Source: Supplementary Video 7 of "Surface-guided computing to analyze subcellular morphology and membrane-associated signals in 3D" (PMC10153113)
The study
The authors present u-Unwrap3D, software that maps a 3D cell surface and its signals onto simpler representations, including a flat 2D map, and back.

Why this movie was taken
To apply the method to blebs (round membrane protrusions) on one MV3 melanoma cell expressing SEPT6-GFP, a Septin marker, imaged by 3D light-sheet microscopy every 1.21 s for 200 frames; scale bar 10 µm. View 1, columns left to right: raw fluorescence (normal and inverted grey), 3D surface, topographic surface (d = height), flat (u,v) map. Coloured rows: segmented blebs (one colour each, grey elsewhere); mean curvature H (red positive, blue negative, -1 to 1 per µm); normalized Septin (blue low, red high, 0.8 to 1.4). View 2: curvature on the flat map (top) and on the 3D cell from front and back (bottom), with pink tracking overlays beside or over it. The flat map's left and right edges join; its top and bottom are most distorted. Only part of the cell is in focus.

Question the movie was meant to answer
Can individual blebs be segmented and followed over time across these representations, and how do surface shape and Septin signal change?

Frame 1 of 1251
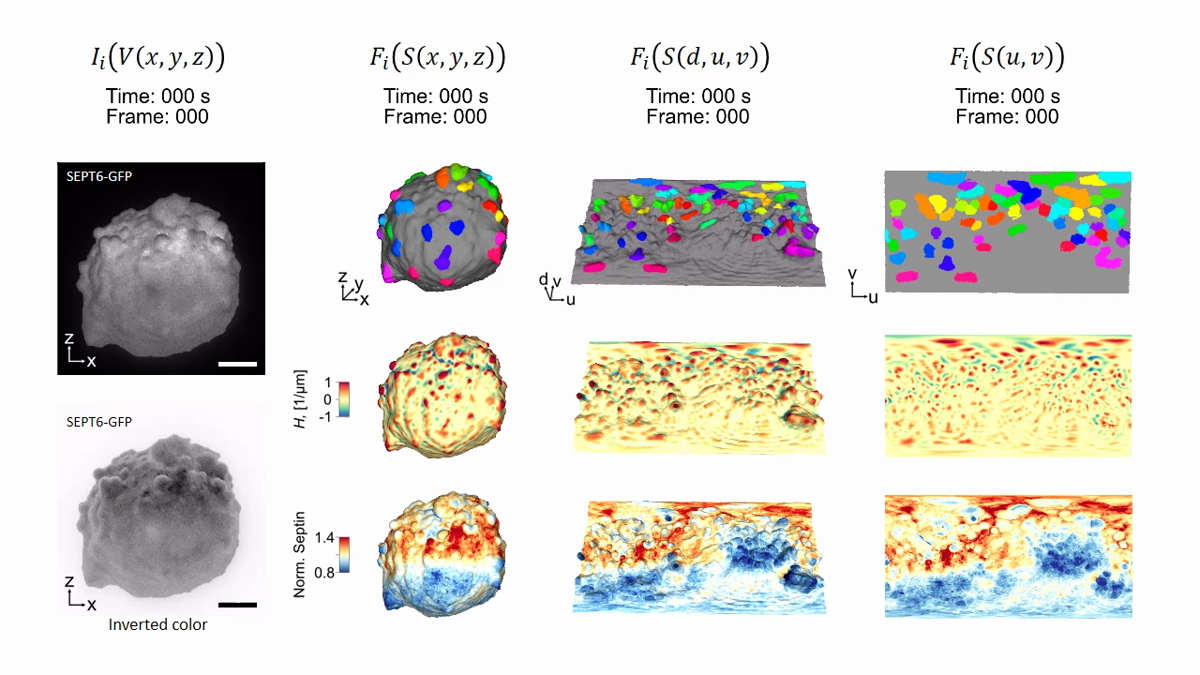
This rounded MV3 melanoma cell is covered with blebs, and the movie will ask how their shape relates to Septin at the cell cortex. In blebbing cells generally, actomyosin contraction pressurizes the cytoplasm. Where the membrane detaches from the cortex or the cortex ruptures, a bleb inflates within seconds; actin and myosin then reassemble beneath it and pull it back over tens of seconds to minutes. Septins are GTP-binding filament proteins that favour micrometre-scale membrane curvature, and earlier melanoma work found that they assemble at bleb-generated curvature and scaffold NRAS survival signalling. Sampling every 1.21 s should allow individual blebs to be followed.

At time zero the blebs are unevenly distributed: dozens of domes a few micrometres wide crowd the upper half of the cell, while much of the lower surface is smoother. The domes curve outward, with inward-curving membrane around many of them. SEPT6-GFP is enriched in this blebby region, apparently more between and beneath blebs than on many domes, as expected if Septin favours bleb bases. The lower half and one broad patch elsewhere read low, but because only part of the cell is in focus, this may not be true polarity. One frame cannot show which blebs are growing or retracting.

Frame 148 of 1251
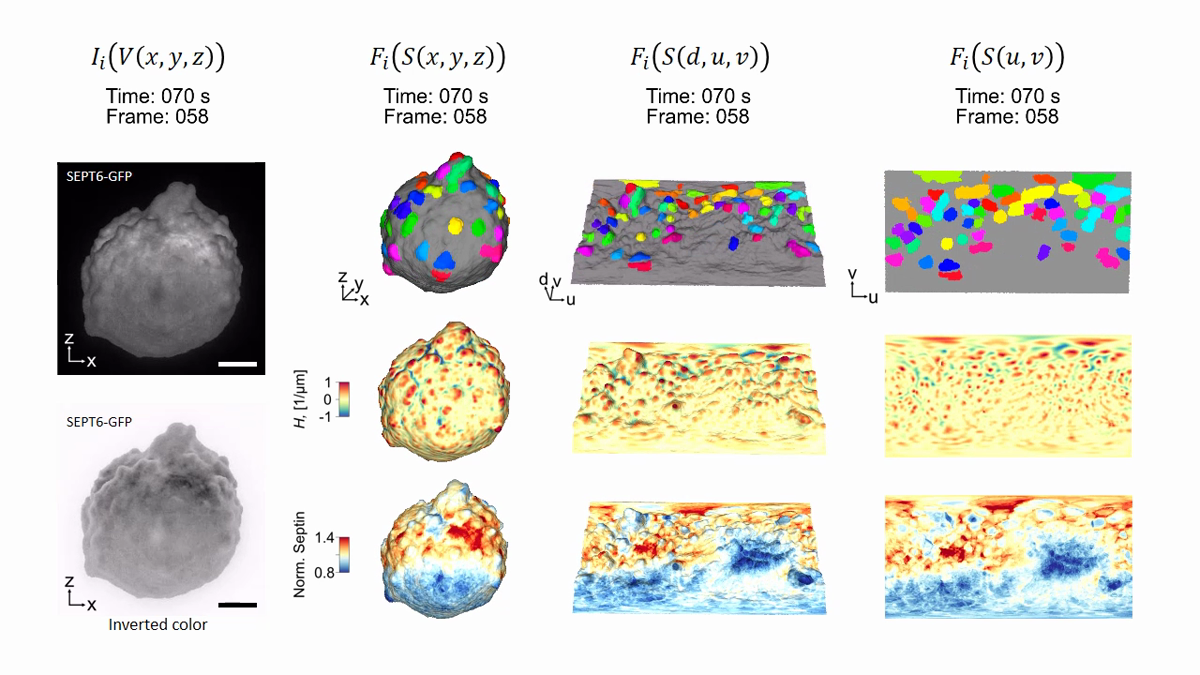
The cell is turning over its blebs while keeping the blebbing confined to the same upper region. By 70 s individual domes have been replaced or reshaped, yet the crowd persists and most of the lower surface remains smooth. Two larger bulges behave differently: the low-Septin bulge on the lower flank swells by about 1 µm for the first 5 s, then shrinks, mostly by about 20 s, to a small remnant, while the upper pole rises about 3 µm into a knob, reaching its full height near 60 s. Probably the cortex has reassembled and contracted under the first while a weaker cortex lets pressure push out the second, but neither actin nor pressure is imaged, and one need not cause the other.

SEPT6-GFP still forms a network around paler domes, and the new knob is also mostly pale. Its brightest patch shifts in shape but stays within the blebby region, so the Septin pattern outlasts many single blebs. This suits assembly at repeatedly curved bleb bases. The large dim patch also persists, consistent with either stable depletion or poor focus.

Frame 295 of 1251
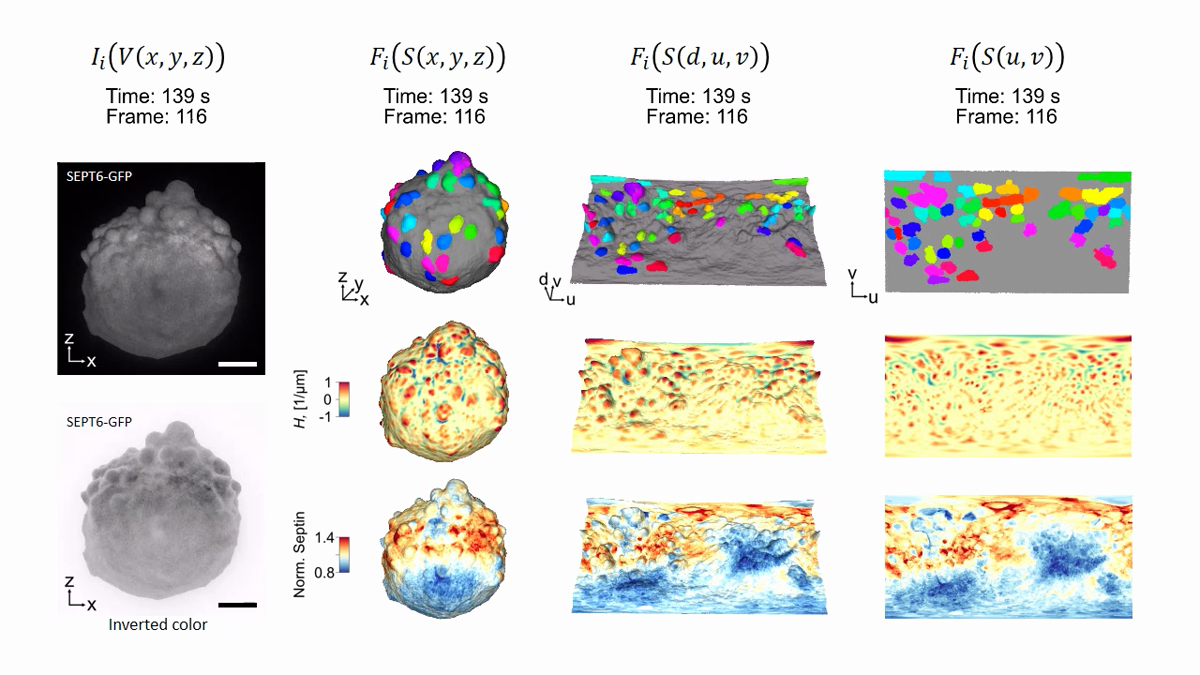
The cell keeps replacing blebs without moving the blebbing region, but by 139 s the crown around the upper pole looks more like a cluster of separate, rounded domes. The pointed knob has given way to a rounder polar bleb flanked by several others, so this protrusive site persists while its shape is remodelled. Repeated local detachment and healing of the cortex would explain this, although neither actin nor myosin is imaged. The lower surface stays mostly smooth, with few blebs.

SEPT6-GFP builds its broad bright patch up to about 100 s, then loses roughly half of that strongly enriched area by 139 s, leaving smaller spots and strands, many lying between pale domes. The knob stays pale, and beside it the normalized signal drops from about 1.17 to 1.07 as a lobe swells between about 133 and 139 s. Septin therefore probably redistributes as bleb bases form and disappear, while newly expanded membrane carries less of it; stretching or diluting an existing coat could look similar. The two dim regions persist, one of them bordered by few blebs, but focus still limits what that says about Septin depletion.

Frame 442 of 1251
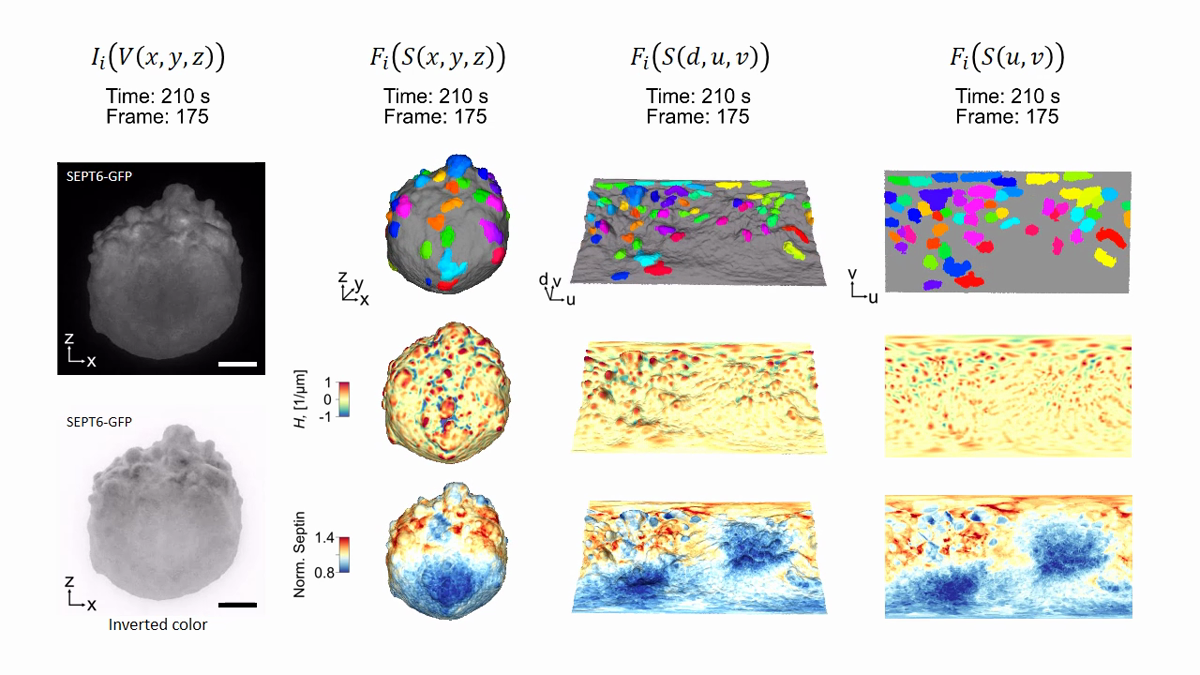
The cell keeps renewing its apical crown and is now also bulging more strongly on the normally smooth lower front. A lobe beside the polar knob swells to a maximum near 148 s, then the pole subsides to a narrower knob by 210 s. Low on the front, a small group of bulges becomes larger and more sharply curved, mostly in the last 20 s or so, with inward-curving membrane around it. Blebbing is therefore biased to the upper region rather than restricted to it. A local weakening of cortex attachment would explain the new bulging, but neither the cortex nor pressure is imaged.

SEPT6-GFP still surrounds pale domes in the crown, and a Septin-rich patch there broadens, then breaks into thinner strands. The pale membrane beside the knob recovers by about 145 s but pales again, more weakly, near 151 and 170 s, each time as the lobe bulges again. Each loss is transient, and it repeats with each bleb. The lower bulges lie in a deepening low-Septin patch: high curvature has not visibly recruited Septin here, perhaps because it is too recent, or because poor focus hides the signal.

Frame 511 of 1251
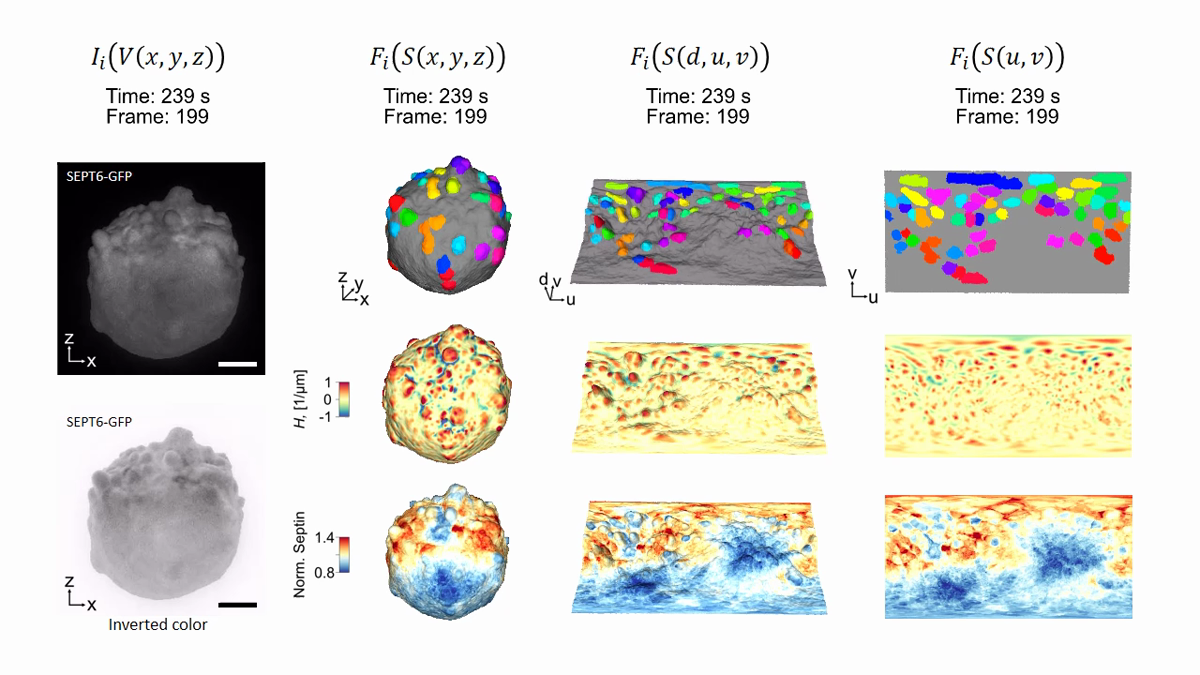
The cell finishes one round of blebbing on its lower front and begins another, while the crown keeps renewing itself. The bulges that had sharpened by 210 s flatten by about 222 s, then rounded domes rise at nearly the same place, peak near 234 s and are still present at 239 s. This suits cortex re-forming beneath the first set and failing there again, though it is not imaged. No Septin-rich network appears around either set, so curvature alone does not visibly recruit Septin here; poor focus could still hide it. Higher up, a pale dome swells on the front flank and flattens again between about 229 and 239 s, and another pale dome rises just below the pole from about 232 s.

The polar knob itself sinks by about 1 µm between 200 and 220 s. On the upper back, a bleb inflates within a few seconds near 219 s and subsides more slowly, by about 230 s. Its normalized Septin drops from about 1.18 to 1.05 as it expands and recovers as it shrinks, favouring dilution or delayed assembly on new membrane. Nearby, a Septin-rich patch builds by 215 s, stays strong to about 230 s, then thins into strands. Septin accumulations can thus come and go within tens of seconds, while the crown's overall enrichment persists to the end of this recording.

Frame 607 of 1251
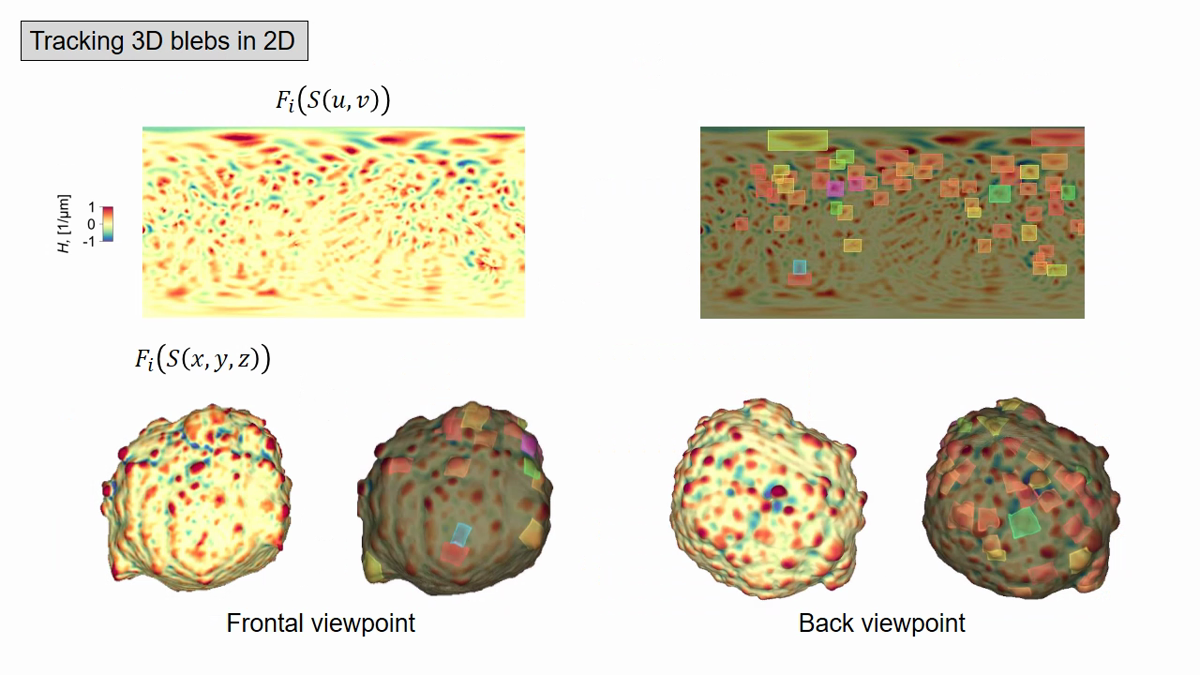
The cell is now shown from both sides as a curvature map without a clock. The pattern of curvature matches that at time zero, so the same recording starts again and differences from 239 s are not new bleb growth or retraction. The bulge on the lower flank is the one that shrank early on.

The back view refines the earlier picture of a blebbing crown. Strongly curved domes spread well down the back face, while the lower front is smoother, with only a few tracked sites. Bleb-permissive cortex therefore probably covers the upper cell and extends unevenly down one side. One sharp dome on the back is ringed by inward-curving membrane, and a similar rim undercuts the broad upper lobe, as expected where a bleb's neck meets attached cortex.

The tracking boxes select only some outward-curved spots; the many untracked small ones may be shallow folds or minor blebs. Septin is not displayed here, so these necks cannot be compared with its enrichment in this view.

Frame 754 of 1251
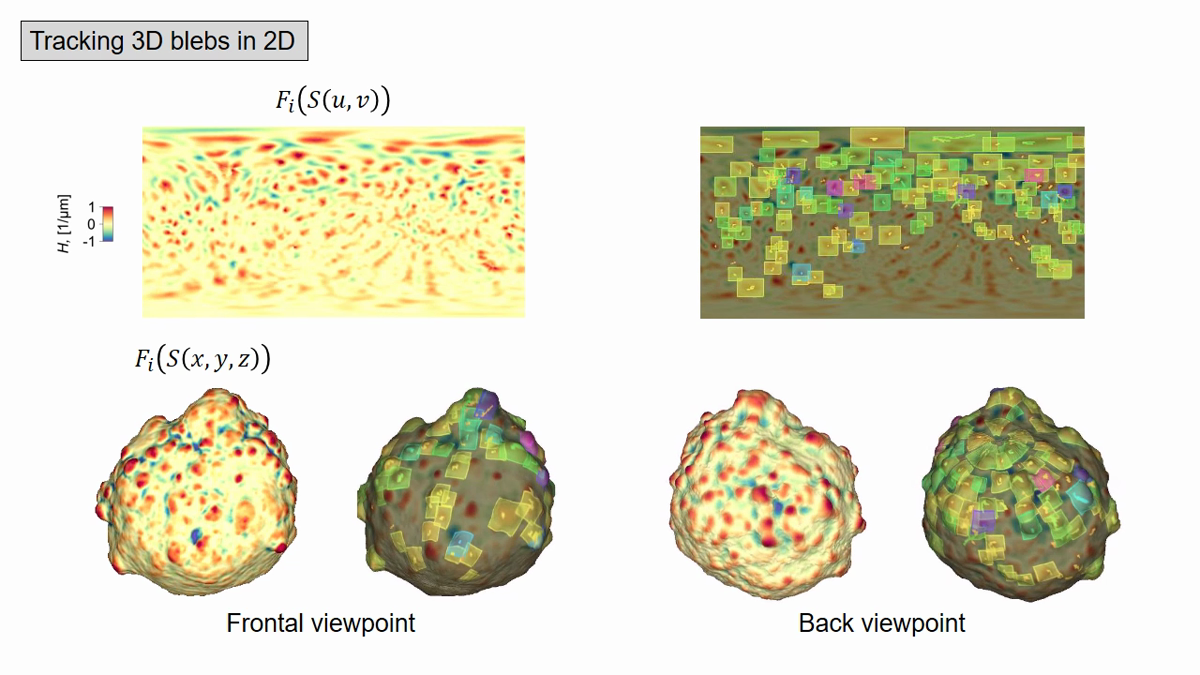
The cell renews individual blebs while holding the blebbing territory in place, as the first 53 s of the recording play again. On the back, the sharp dome ringed by inward-curving membrane loses its distinct form within about 15 s, and other domes later cluster nearby; its cortex has probably re-formed and pulled it in, though cortex is not imaged. The lower-flank bulge subsides mostly by about 20 s, while the polar lobe rises in steps, still gaining height at 50 s as a narrower knob. The two overlap without keeping step, which gives no sign that one drives the other.

The tracked blebs leave mostly short paths, and a few sites persist throughout, so blebs appear to swell and subside nearly in place rather than travel across the surface. This suits local membrane detachment from a fairly stationary cortex. Tracked sites crowd the crown and back and are sparser on the lower front, where one pit of inward curvature appears late. Boxes on the upper back are stretched because the flat map's upper edge lies there, behind the knob. Tracked area nearly doubles while strongly outward-curved spots become fewer, so the tracker is picking up existing blebs and blebbing has not visibly increased.

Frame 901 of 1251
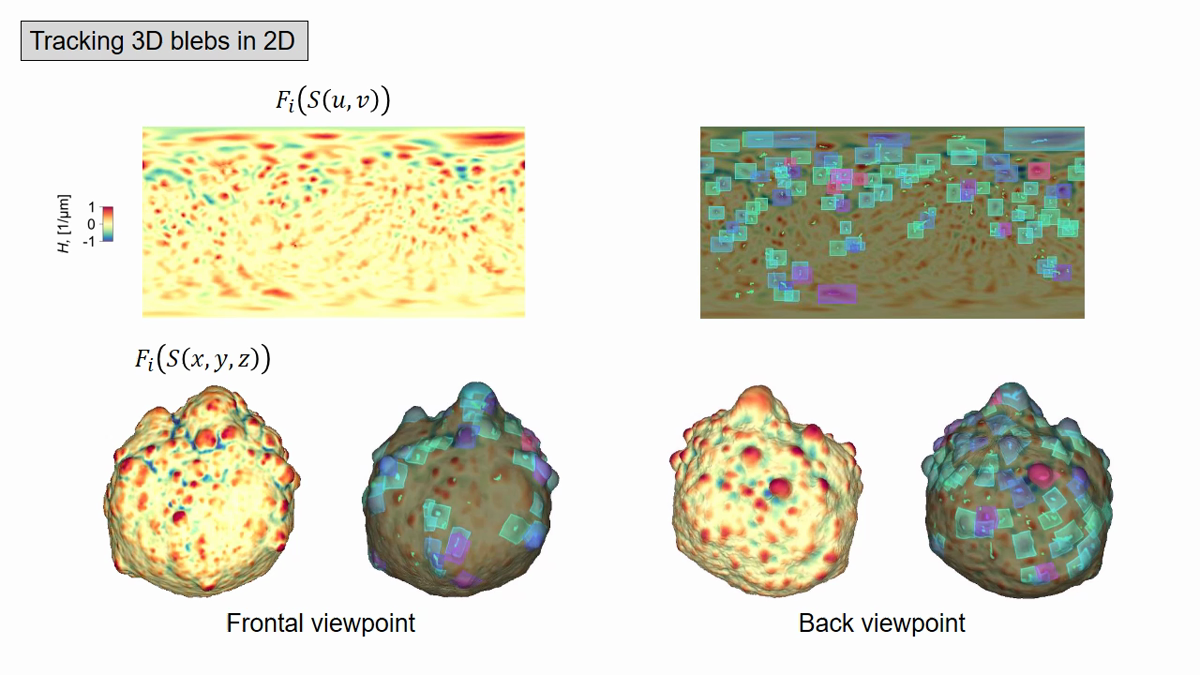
Between 53 and 123 s of the recording the cell shifts from many small bumps toward somewhat fewer, better-separated round blebs, while the blebbing territory stays put. Strongly outward-curved spots fall by about a sixth with little change in their size. Its narrow polar knob fills out into a rounded dome, and smoother membrane separates the blebs on the back. This is the build-up to the separate-dome crown of 139 s.

On the back, one continuously tracked site carries a sharp dome at about 70–78 s, becomes less distinct, then bears a much larger dome ringed by inward curvature by 123 s. The cell probably reuses a spot where membrane-cortex attachment stays weak after each retraction, although neighbouring blebs could have been linked into one track. On the front, a sharp mid-front dome comes and goes at about 90–105 s, and a rimmed dome just below the pole swells near 101 s, shrinks and swells again by about 119 s. The pit of inward curvature fades and reappears, and the broad lower face stays fairly smooth.

Tracked area slips slightly, so the earlier rise did not continue. Small blebs probably retracted or merged into larger ones, but lost tracks could contribute.

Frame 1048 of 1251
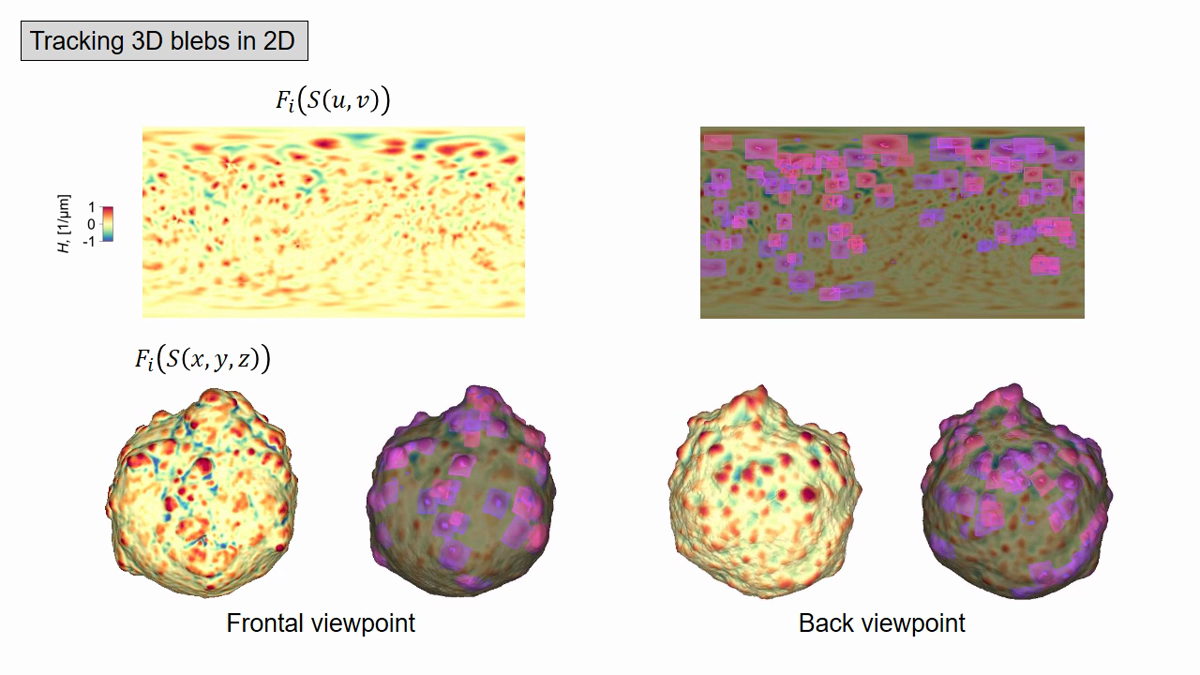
Between 123 and 193 s of the recording the cell reuses weak spots for blebbing. On the back, the large dome shrinks into smaller bumps by about 136 s, a sharp dome rises again at about the same place near 177–183 s, and then a neighbouring dome dominates. A tracked site persists near this spot throughout, supporting the idea that membrane-cortex attachment there stays fragile after each retraction and can fail next door, though the cortex is not imaged.

The upper pole also cycles: its dome splits into two lobes at about 140–150 s as a bulge swells on the shoulder, condenses into one knob near 170 s and subsides to a small point by 193 s. This is the sideways swelling seen near 148 s in the first pass, now with its far side visible. On the front, small bulges and inward-curving folds roughen the lower face late, the beginning of the low-front bulging that was strong by 210 s.

Much of the tracked population appears to turn over while a few sites last. Tracked area dips near 182 s and recovers by 193 s, but strongly outward-curved spots stay about as sparse as at 123 s or slightly sparser. The recovery is therefore in the tracking, and the earlier thinning of the bleb crowd has not reversed.

